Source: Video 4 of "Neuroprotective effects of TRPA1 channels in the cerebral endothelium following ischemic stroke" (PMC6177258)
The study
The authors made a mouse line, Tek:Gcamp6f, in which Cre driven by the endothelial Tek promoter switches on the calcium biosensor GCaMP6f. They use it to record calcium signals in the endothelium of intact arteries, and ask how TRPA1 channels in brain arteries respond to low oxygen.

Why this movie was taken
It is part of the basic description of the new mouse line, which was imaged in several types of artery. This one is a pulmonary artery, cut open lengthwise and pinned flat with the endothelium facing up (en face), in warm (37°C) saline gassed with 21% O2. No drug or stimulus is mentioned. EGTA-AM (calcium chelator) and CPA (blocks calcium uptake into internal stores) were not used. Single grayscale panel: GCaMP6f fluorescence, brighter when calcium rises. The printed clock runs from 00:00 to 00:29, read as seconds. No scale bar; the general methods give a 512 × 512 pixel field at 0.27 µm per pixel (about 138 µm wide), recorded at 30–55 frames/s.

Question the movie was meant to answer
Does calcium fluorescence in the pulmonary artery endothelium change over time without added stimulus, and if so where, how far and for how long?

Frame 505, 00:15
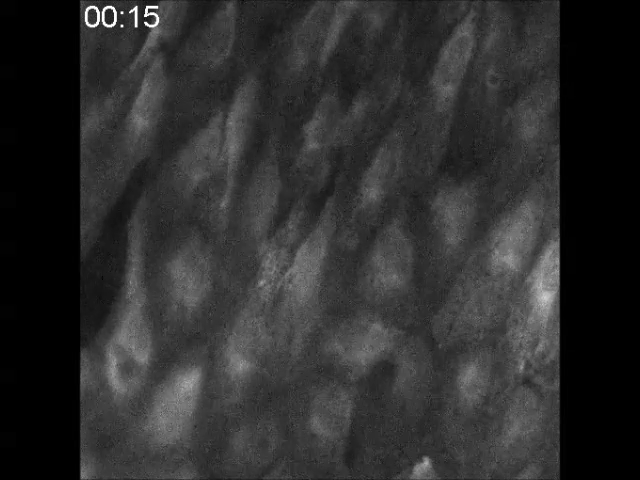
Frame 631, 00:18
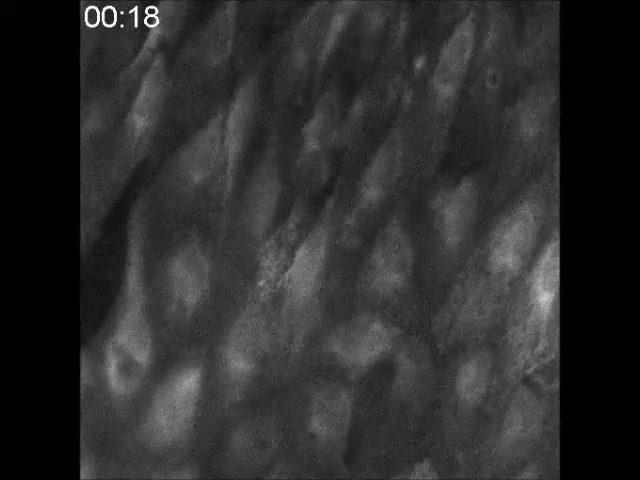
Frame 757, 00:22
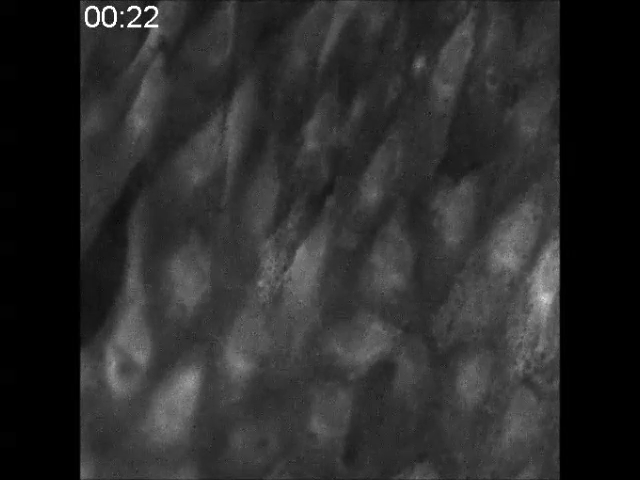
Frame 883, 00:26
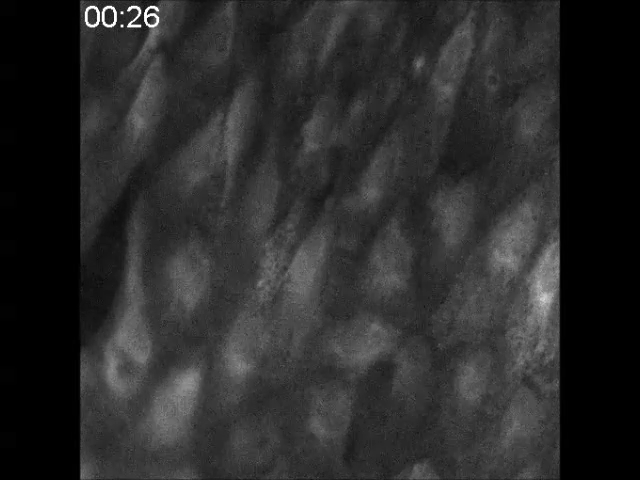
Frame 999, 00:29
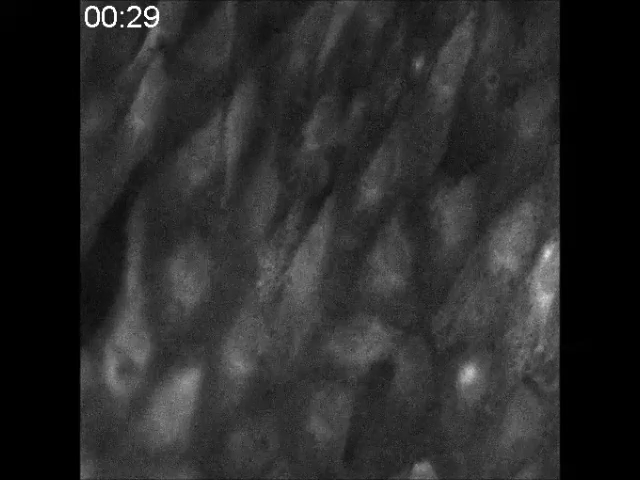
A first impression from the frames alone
One calcium microdomain switches on in steps and stays on to the end. Absent at 00:15, the spot flickers from 00:16, plateaus by 00:18 and is still present at 00:29, while most other rises last 0.3-3 s. The surrounding tissue does not visibly move or refocus. A second spot about 5 µm away lights through 00:28 and is gone late in 00:29. Inference: a channel cluster locked in a high-activity mode, perhaps at a projection through the elastic lamina toward muscle, or a slowly cleared compartment. An adhering particle or sensor-filled vesicle could look similar, but the flickering start and the neighbouring transient argue somewhat against that.

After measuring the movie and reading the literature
A tiny calcium hotspot turns on and stays
In one unstimulated mouse lung artery, one spot about 3 µm wide in or beside a lining cell starts flickering with calcium, then stays lit for at least 11 seconds until filming stops, while most nearby calcium flashes fade within about a second.

Limits first. This is one site in one pulmonary artery film, with no clear repeat in five other movies, none pulmonary. No blocker, calcium-free saline or second colour is available, so its cause is untested.

Resting artery endothelium normally signals with brief, local rises of calcium. Here a small area in the dark gap beside an elongated cell is nearly silent for almost 16 s, apart from one weak event at 7.7 s. It then fires three bursts of rising size and fuses into a plateau that stays above half height for 11.4 s, to the last frame. Fluorescence there doubles, over about 7 µm². A second site about 4.5 µm away lights near 28 s and goes out. The reader's description is right, except that 'steps' suggests quantal levels, and the test for those came out against them.

The usual artefacts explain it poorly. Tissue drift is smooth and small, sharpness does not jump at onset though it falls slowly late, nothing is saturated or duplicated, and control spots show only bleaching. A particle that landed would not dip repeatedly to near baseline and recover in place. The strongest evidence is kinetic: in the early bursts the signal falls by half in about 0.2-0.3 s, like a neighbouring site's transients. So calcium is probably supplied continuously (inference). Against this, later plateau dips are shallower and slower, 0.47-0.65 s.

Stores were intact, so membrane channels such as TRPV4 and fused IP3-receptor release are both open, as is a local leak from dissection damage. The reader's 'high-activity mode' and projection toward muscle are possible but untested. Another site (520,369) also turns from silent to nearly continuous irregular bursting after 14 s, so spot A may be the extreme of a range.

The scan that ranks A first was tuned after A was known and also passes drift ramps. A cerebral site under EGTA-AM and CPA rose and stayed up, but slowly, after a field-wide dip and alongside other sites; it is only a lead.

The source passages use this movie only to show sensor expression. Its cerebral events average 0.4-0.45 s for sparklets and 3.0 s for large resting transients, and the plotted traces are brief. Pulmonary TRPV4 sites scored by dwell time, carotid events of several seconds and persistent sparklets in arterial muscle are known. I rate it a real, single, truncated example of a known kind. A longer recording with store depletion, calcium-free saline and a TRPV4 blocker would settle the source.

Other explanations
1. Adhering particle or debris, about 4%. For: bright, round, persistent. Against: fixed centroid from first flicker, earlier weak event nearby, repeated fast dips to near baseline with recovery in place.

2. Focus or tissue motion revealing a bright structure, about 5%. For: slow x drift of about 1.2 px, slight late blur. Against: no jump in shift or sharpness at onset; control spots show only bleaching.

3. Slowly cleared compartment or sensor-filled vesicle, about 6%. For: later dips are slower (0.47-0.65 s). Against: half-falls of about 0.2-0.3 s in the early bursts, and 0.18 s at the dip from frame 649.

4. IP3-receptor release site firing so fast that events merge (pulsar-like), about 35% of the whole. For: stores intact in this movie; flicker; another site (520,369) goes from silent to nearly continuous bursting after 14 s. Against: a plateau this flat is unusual for puffs (established knowledge).

5. Local injury or membrane leak in a dissected artery, about 10%, overlapping with the entry account. For: onset then persistence. Against: no spread through a visible cell in 13 s. Not excluded.

6. A deeper or overlying cell, not the elongated one: not excluded. The spot sits in the dark gap beside it.

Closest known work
NEAREST OPENED: PMC8448527 (passages): TRPV4 sparklets in mouse pulmonary artery endothelium, en face, Fluo-4 + CPA, scored as NPo from dwell times at up to four quantal levels. Same tissue and local site activity. Differs: stores blocked, other dye; no site switching on for over 11 s in the passages read. Left as new: one trace of a site passing from near silence through merging bursts to a held plateau, without levels or source identified.

PMC5779028 (Marziano 2017, not opened; seen in the reference list of PMC8488390): TRPV4 cooperativity in small pulmonary arteries. May be nearer still; its traces were not checked.

PMC8488390 (opened, passages): review; AKAP150-dependent cooperative TRPV4 activation at endothelial projections in mesenteric artery.

PMC7139994 (opened, passages): mouse carotid endothelium; median basal event durations 1.25 s (wild type) and 4.25 s (TRPV4 knockout). Seconds-long events are ordinary; spread larger (47-66 µm²).

PMC3974850 and PMC4360655 (opened, passages): cite 'persistent calcium sparklets' / constitutively active L-type channels in arterial muscle (Navedo 2005, 2007; originals not opened). Same idea; other cell type and channel.

PMC3765507 (search abstract only): elementary TRPV4 signals in endothelium.
PMC9922848 (opened): no sparklet match found.

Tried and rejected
Quantal step test by Gaussian mixture: no support beyond two components.

First two automatic scans: a check was confounded by bleaching and drift; a check required an abrupt jump and left spot A off its list, so its negatives do not count. The revised scan ranks A first, but it was tuned after A was known and accepts many drift ramps (12 of 38 sites here, 107 of 145 in video 1 end high).

Handover from the dash to A: plateau correlation 0.00, no link. The A-B correlation (-0.52) is unreliable because B lies in A's background ring.

Video 5 parallel examined, not counted as a repeat.

